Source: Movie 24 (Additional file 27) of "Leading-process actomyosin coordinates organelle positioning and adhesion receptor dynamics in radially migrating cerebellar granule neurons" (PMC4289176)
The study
The authors film cerebellar granule neurons from postnatal day 7 mice migrating along glial fibres in culture, and ask how the actin cytoskeleton relates to organelles and cell-cell adhesions.

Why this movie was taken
It is a computed plot made from a spinning-disk confocal time-lapse of one untreated neuron. The neuron expresses RFP-Lifeact (reports F-actin) and JAM-C-pHluorin (adhesion receptor, fluorescent at neutral pH, so it reports receptor at the cell surface). The segmented cell lies in a tilted 3D box. The grey line approximates the direction of migration; black planes are selected cross-sections of the segmentation. Curves above the line give intensity along the cell: red, RFP-Lifeact; green, JAM-C-pHluorin. The paper does not explain the colours of the cell image itself. No clock or scale bar is visible in the frames seen. The source sequence is listed as one image every 2 min for 18 min, but this file has only 6 frames, so its frame interval is uncertain.

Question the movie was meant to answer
How are surface JAM-C and F-actin distributed along a migrating neuron over time, and how do the two profiles compare?

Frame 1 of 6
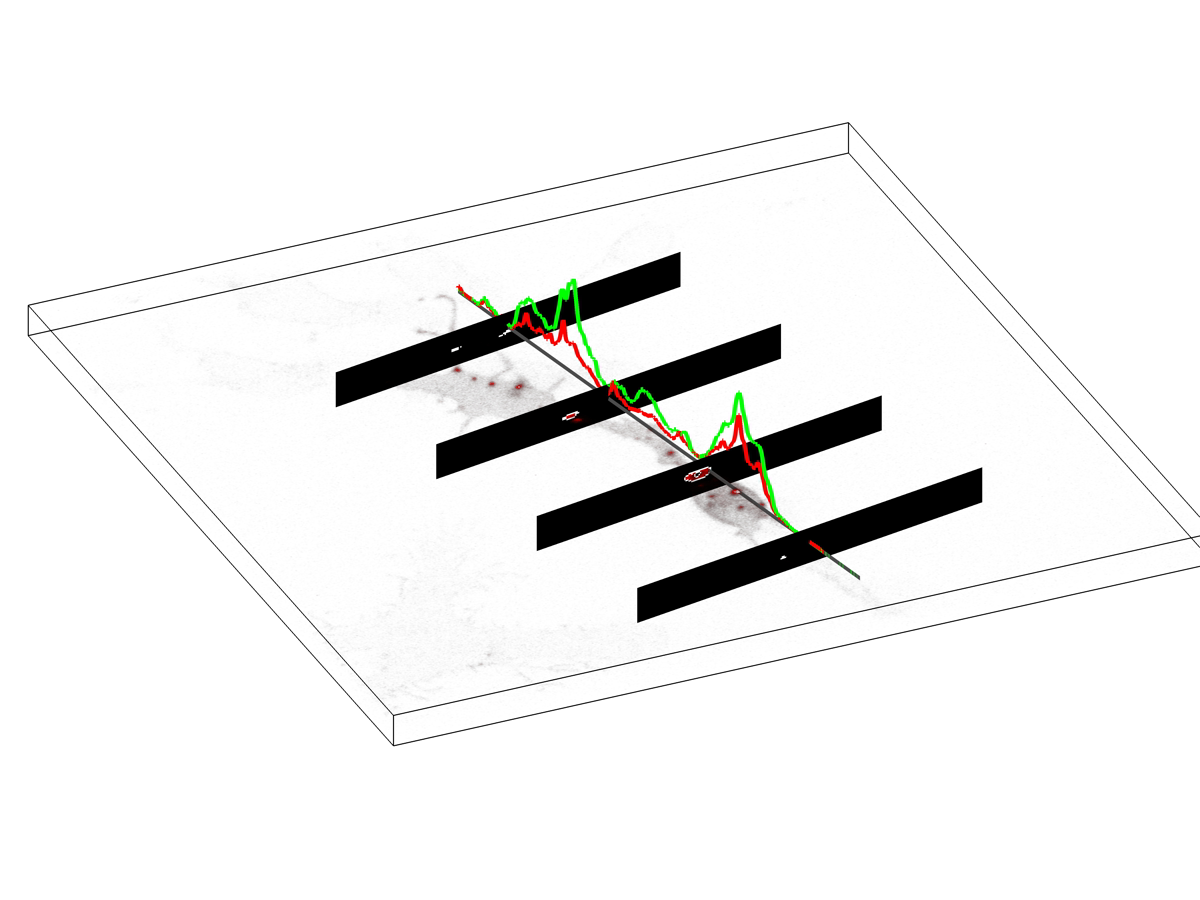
A cerebellar granule neuron crawls along glial fibres by extending a leading process and then drawing its nucleus-containing soma after it. In other work, the soma advances in steps: actomyosin in the leading process generates traction and helps move the centrosome before the nucleus follows, and punctate surface JAM-C adhesions are thought to give that force something to act against (PMC5331215). Adhesions must therefore form and release in the right places. This experiment asks where surface JAM-C lies relative to F-actin along one untreated cell.

The neuron is already elongated: a compact swelling, probably the soma, continues through a narrow neck into a broad, flattened expansion bearing fine filopodium-like processes, probably the leading side, although the plot does not mark the direction of travel. Surface JAM-C is concentrated about equally in the expansion and the presumed soma, with only a low rise along the neck. Lifeact peaks at nearly the same positions, but its peak in the expansion is only about half its peak in the soma, so F-actin is weighted more toward the cell body than the receptor is. Discrete puncta lie beneath both main peaks and could be adhesive or actin-rich clusters. Thicker regions may contribute more signal per slice, and comparing the two curves' heights does not give molecular ratios. The naming of the curves follows the legend and is provisional, because in the companion plot of another JAM-C neuron they follow the opposite markers. One frame cannot show whether the soma is moving.

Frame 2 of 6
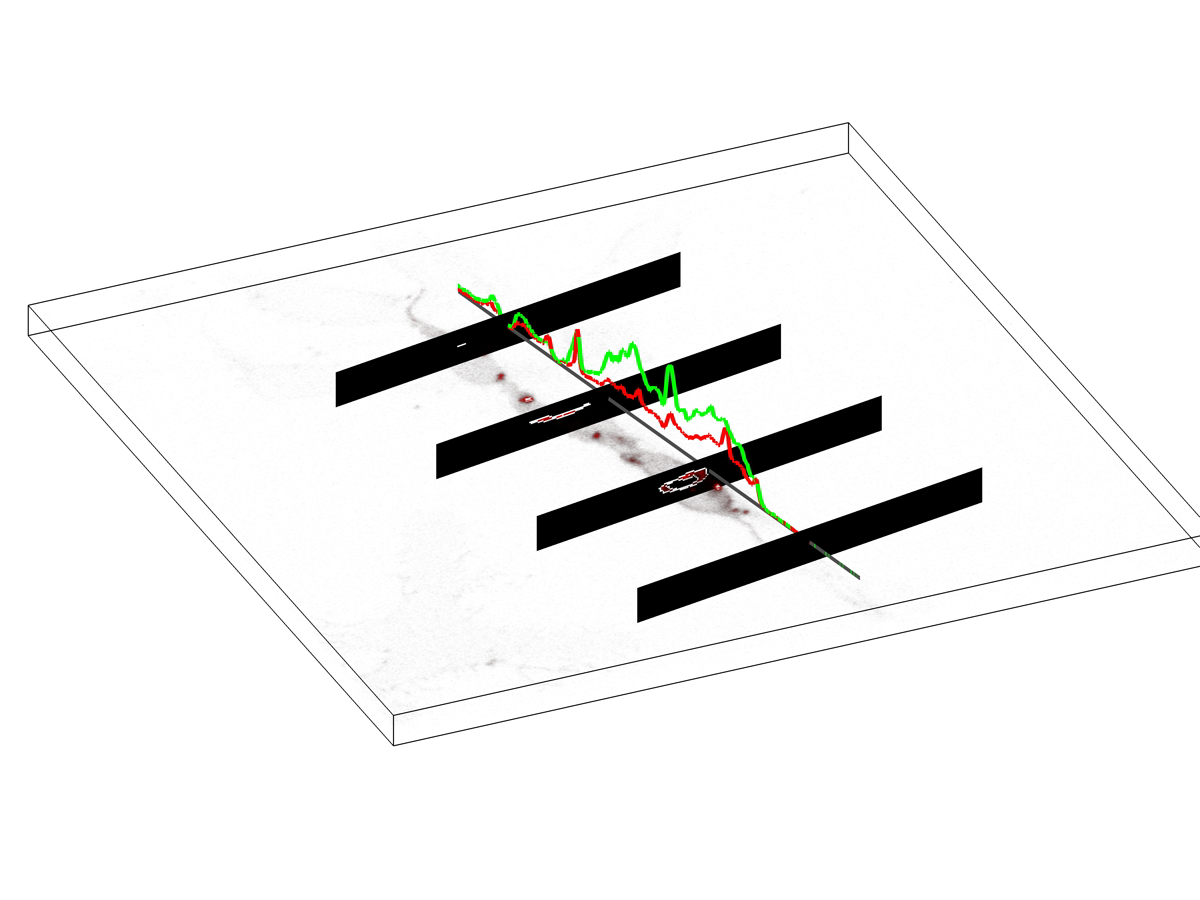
The neuron appears to be drawing its soma into the leading process. The rear edge of the signal has shifted modestly toward the former expansion, by about a fifth of a soma length, and the third cross-section now cuts a larger, hollow profile, probably cortical signal around the nucleus. This supports the expansion being the leading side.

The distal expansion has meanwhile narrowed and lost most of its fine side processes, and the strong JAM-C peak it carried has largely gone, while the region near the second cross-section has become broad and flat. Forward flow of the soma and partial retraction of the front could both contribute.

Surface JAM-C now fills the former neck: measured from the sloping axis, it forms three similar humps, in the proximal leading process, the neck and the soma, with the soma only slightly lower. Lifeact also fills this region but rises toward the soma, with sharp peaks at a distal punctum and near the rear of the soma. The profiles overlap but are no longer closely matched. Receptor redistribution or membrane carried rearward from the retracting front could explain the JAM-C shift; these frames cannot separate them, or show contractile force.

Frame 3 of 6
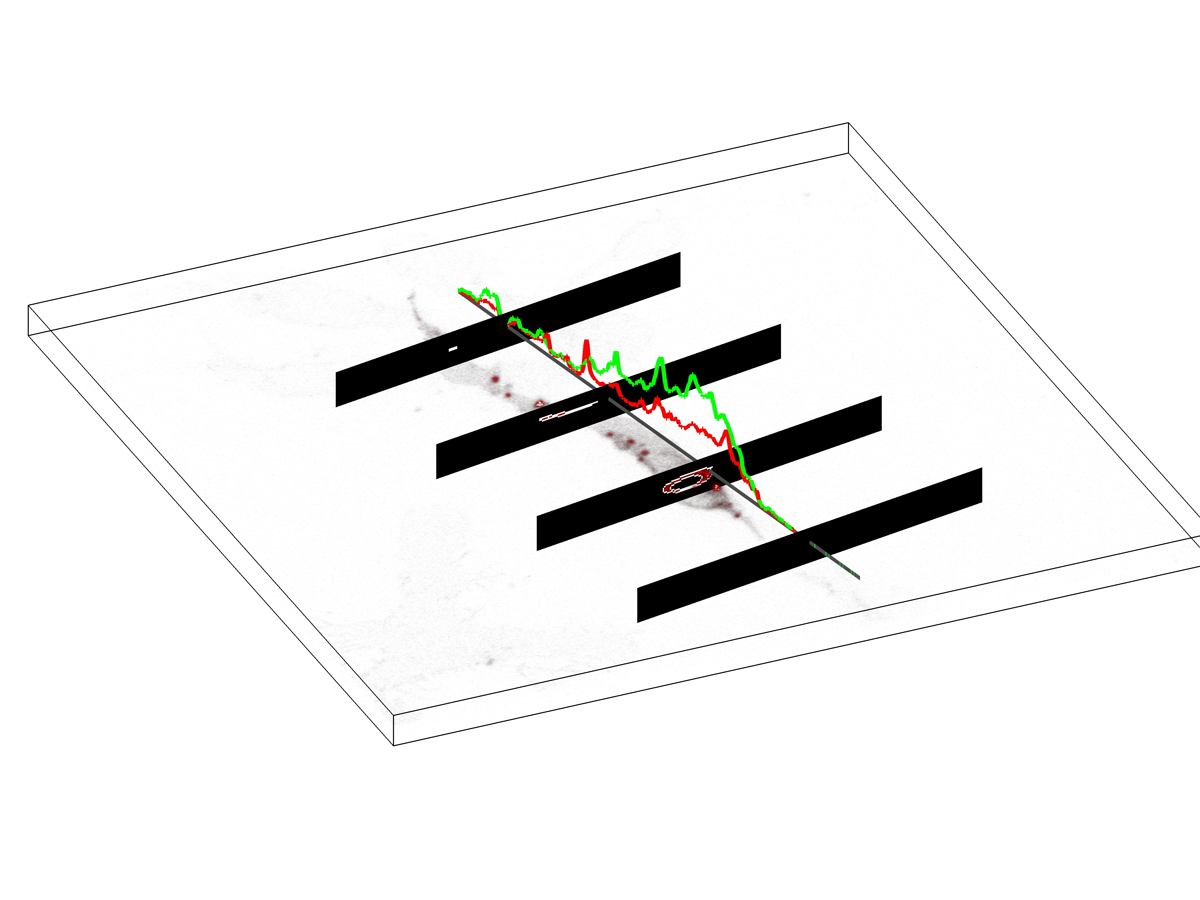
The soma's rear has almost paused: the puncta at the trailing edge and the rear Lifeact peak hold almost the same place, so this interval adds little support for steady forward travel. The change is at the front of the soma, where the cell body has filled out into the former neck and now tapers more smoothly into the leading process. The third cross-section is a more continuous oval ring, consistent with cortex around a nucleus. Cytoplasm or the nucleus may be pushing into the neck, or the cell may simply be changing shape; no nuclear marker separates these. A row of puncta now lines one flank of the widened neck, where the front of the soma has arrived.

Surface JAM-C has shifted back over the soma: the hump in the proximal leading process is lower, and the highest peaks now stand over the front and middle of the cell body. Lifeact rises over the same stretch and still peaks near the soma's rear, so the two profiles have come back together. Its distal peak lies slightly closer to the soma, with a smaller JAM-C rise beside it. Receptor turnover, membrane flow or the thicker soma could contribute.

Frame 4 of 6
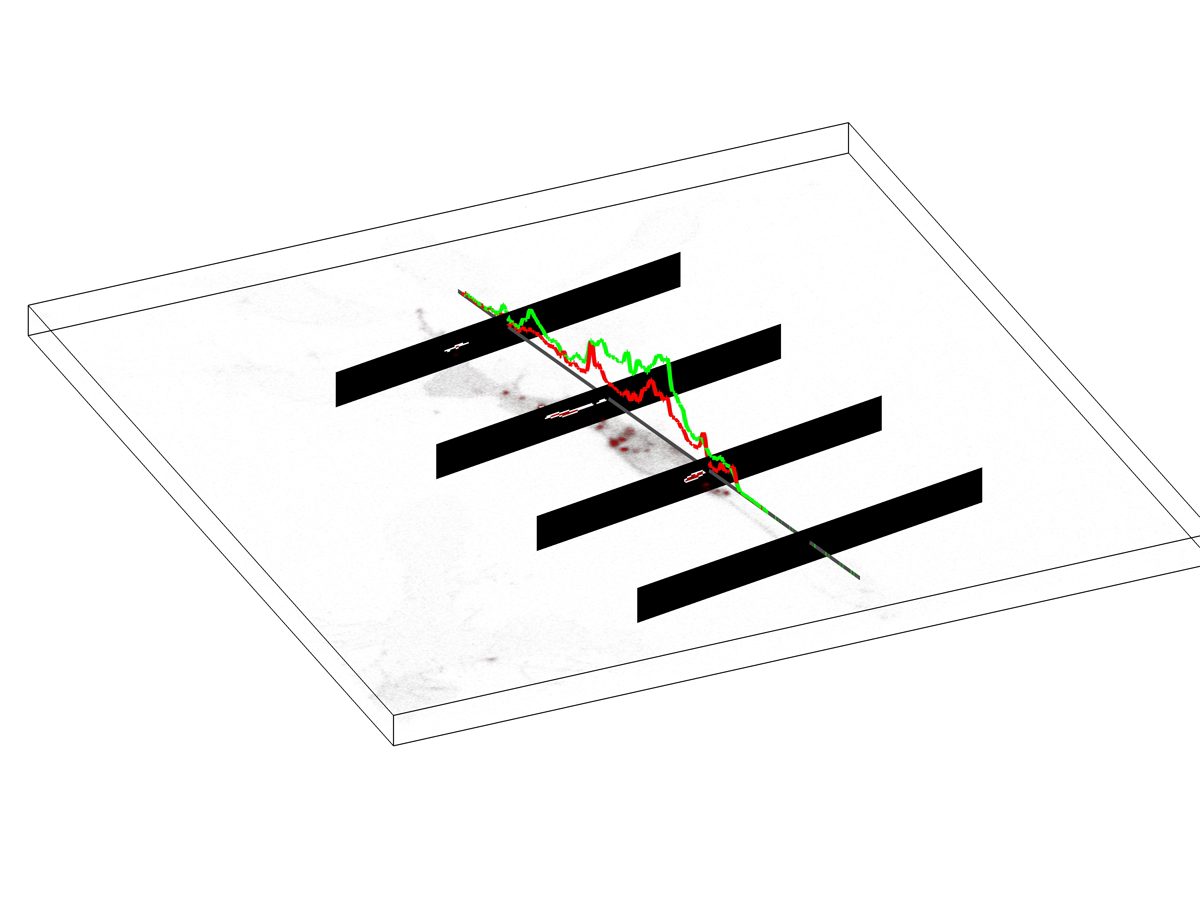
The soma's rear has now come forward sharply after the pause, by roughly two thirds of a soma length, probably a nucleokinesis step. Its bulk has moved out of the third cross-section, where the hollow oval has collapsed to a small, nearly solid profile, and the rear tapers into a thin trailing process. The front of the soma has advanced much less, so the cell body has shortened from behind. The puncta at the back moved less than the cell body, as if the rear were still partly attached while the soma was drawn forward. This favours frame 3's filling of the neck as the start of the advance, though the nucleus itself is unlabelled.

The puncta that lined the neck have tightened into a cluster in the front part of the soma, on nearly the same stretch of the path, matching a new Lifeact hump there. Surface JAM-C is highest just behind this cluster, over the soma, with a lower plateau running into the proximal leading process and a steep drop over the soma's rear. The distal Lifeact peak stays almost stationary, now with JAM-C beside it, so it could mark a holding site. Actomyosin pulling against anterior adhesions would fit, but force is not measured. The distal leading process has spread again, suggesting renewed protrusion.

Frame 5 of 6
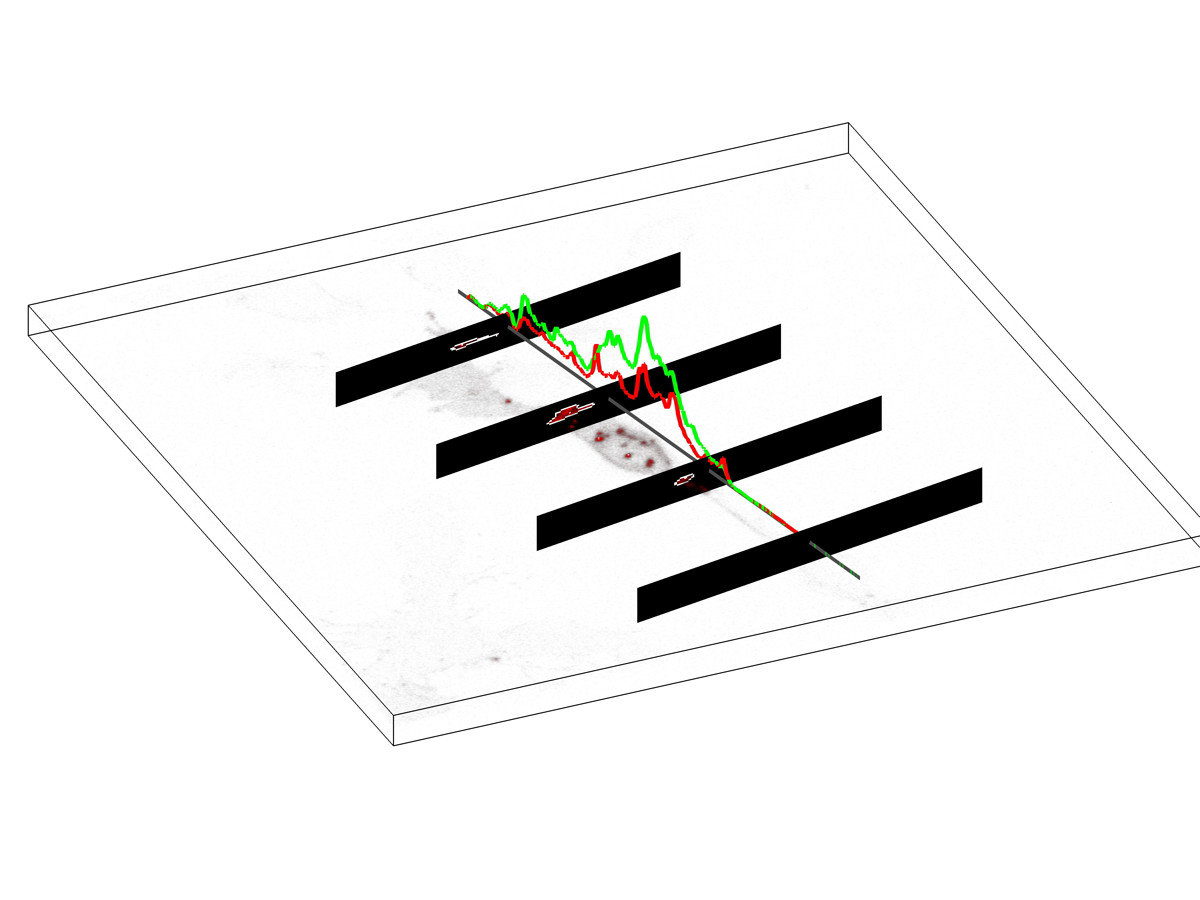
The rear of the soma has almost stopped again while its front fills forward, as happened when the cell body filled the neck. The steep rear edge of surface JAM-C has barely moved since the last frame. The soma's front has broadened into the second cross-section, where a thin sheet has become a thicker, filled profile, and its rear has rounded into a compact oval that narrows just ahead of the third. The rear puncta have crept forward and faded, consistent with trailing attachments weakening.

The tight cluster in the front part of the soma has given way to separate puncta across the cell body, some of them near its rear, so that gathering was transient. They still lie on about the same stretch of the path as before; individual puncta cannot be followed between frames. Surface JAM-C has resolved into a hump near the soma's front and a sharper peak over its anterior half. Lifeact peaks with the latter, and a second Lifeact peak lies behind it on JAM-C's falling shoulder. Receptor and F-actin may share these clusters, though puncta lining up across the soma could also sharpen both curves.

The distal Lifeact peak barely moves as the soma's front closes on it, still fitting a holding site. Ahead, the leading process spreads into a frilled sheet, suggesting continued protrusion.

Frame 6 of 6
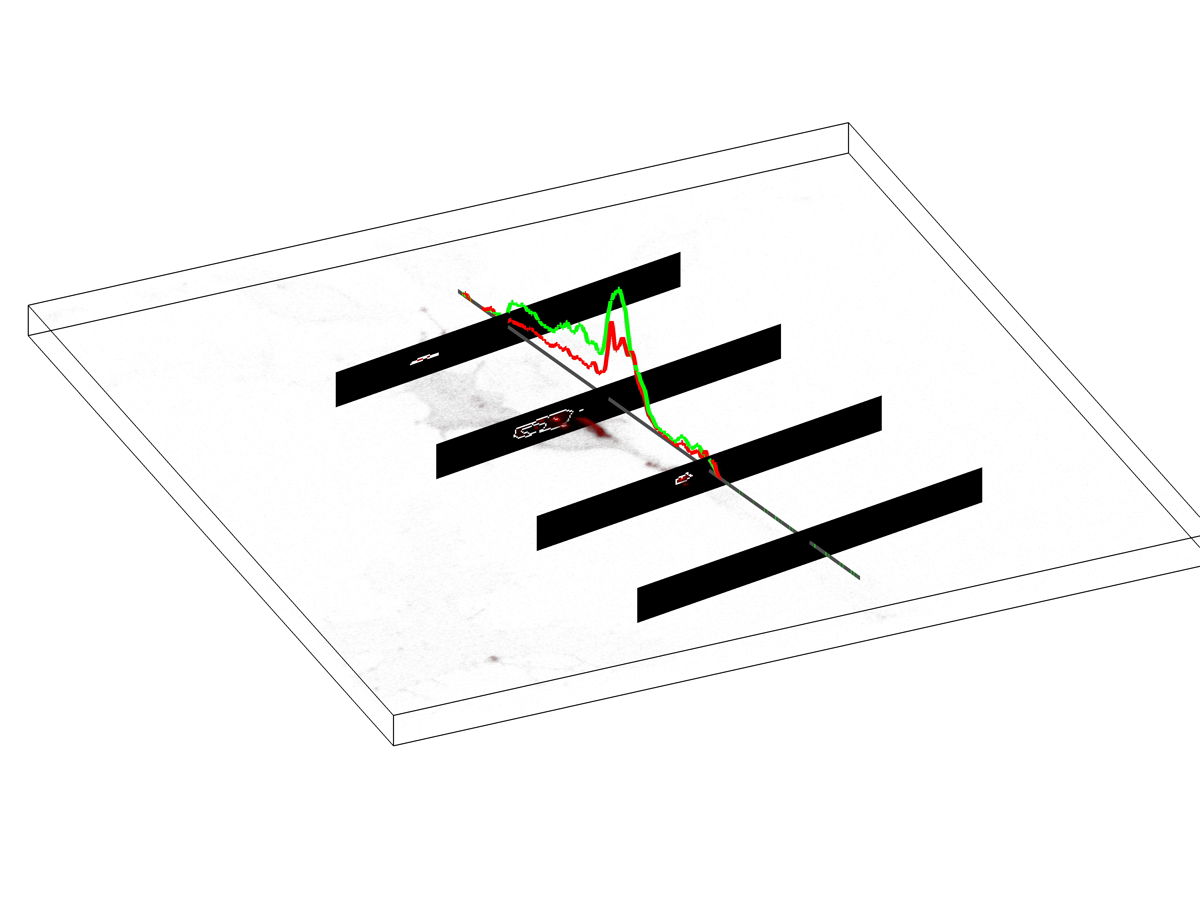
The soma's rear has come forward a second time, by roughly half a soma length, after the interval in which only its front advanced. The second cross-section has expanded into a large hollow profile, consistent with cortex around an arriving nucleus, while the previous soma position has emptied to a tapering tail that keeps a few faint puncta.

The scattered puncta in the cell body are gone. Most of the strong signal now lies in an elongated streak and neighbouring cluster in the soma's rear half, at and just behind that section, where the cell narrows into its tail. Surface JAM-C has a single dominant peak here, and Lifeact peaks with it, as a close doublet. Puncta may have coalesced as the cell body compacted; a contractile rear that pushes the nucleus is possible, but contraction is not measured.

The separate distal Lifeact peak has disappeared, perhaps dissolving or merging with this accumulation, so it was at most a temporary holding site. Ahead, JAM-C keeps a broad shoulder into the spread leading process while Lifeact declines. Overall, the two profiles match closely in frames 1, 3, 5 and 6 and less well in frames 2 and 4, so their agreement changes over time without a simple link to whether the soma is moving.

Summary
A granule neuron migrates by extending a leading process and then drawing its soma into it; in other work, leading-process actomyosin supplies traction and surface JAM-C puncta are its likely contact points (PMC5331215). No frame shows a clock. The companion plot of another neuron also has six frames, which match source images spread over that whole sequence, so these six probably sample the full 18 min, about 3–4 min apart.

In frame 1 the presumed soma and a frilled expansion are joined by a narrow neck. By frame 2 the rear has moved forward slightly and the front has lost most of its fine processes. The soma then repeats a two-part movement. In frame 3 its rear almost stops while the cell body fills the neck; in frame 4 the rear jumps forward by about two thirds of a soma length. In frame 5 the rear again barely moves while the front fills forward; in frame 6 the rear jumps by about half a soma length, leaving a thin tail, with the leading process spread again. Puncta already along the neck in frame 3 tighten in the soma's front in frame 4 and spread across the cell body in frame 5 while staying on about the same stretch of path, then give way to a streak near the rear. This fits stepwise soma movement, although nucleus, force and adhesion strength are unmeasured.

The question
Partly answered. Surface JAM-C and F-actin overlap along most of the cell, and their steep rear edge travels forward with the soma. They share two main zones in frame 1 and a dominant soma-associated peak in frame 6. Their shapes agree best in frames 5 and 6, closely in 1 and 3, and least in frames 2 and 4, when JAM-C stays high in the proximal leading process while Lifeact is weighted toward the soma. Frame 2 follows a small advance and frame 4 a large one, but frame 6 also follows a large advance and matches well, so agreement does not simply track movement. The curves are named by the legend. In the companion JAM-C plot, comparison with its source shows them following the opposite markers; the source for this neuron was not available, and its image did not settle the matter. The overlap conclusion survives a swap; statements about which marker leads or is sharper would reverse. One cell, unknown scaling and thickness effects prevent comparing amounts or inferring causation.

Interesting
1. The distal Lifeact peak drifts slightly toward the soma in frames 2–5, then disappears as a separate peak. It may be an actin focus carried rearward and merged into the final peak, rather than a fixed holding site; if the curves are swapped, it is an adhesion punctum. Low to moderate confidence. The source channels shown separately would settle its identity, and photoconvertible actin or faster tracking against glial landmarks, with and without myosin II inhibition, would test its movement.

2. Puncta occupy about the same stretch of path in frames 3–5 while the soma's rear closes up on them, then are replaced by an elongated streak where the cell narrows toward its tail. They could be substrate-held adhesions that the cell body passes over and then compresses; a contractile rear, merging, or overlap in projection are alternatives. The change is clear, its meaning uncertain. Faster imaging to track single puncta, myosin II imaging and laser ablation of the streak would help.

3. Small puncta lag behind the soma and fade in frames 4–5, possibly trailing adhesions being released or internalised. Low confidence, since bleaching or focus could dim them. A pH-insensitive tag on JAM-C alongside pHluorin would separate internalisation from loss; blocking endocytosis would test whether release needs it.

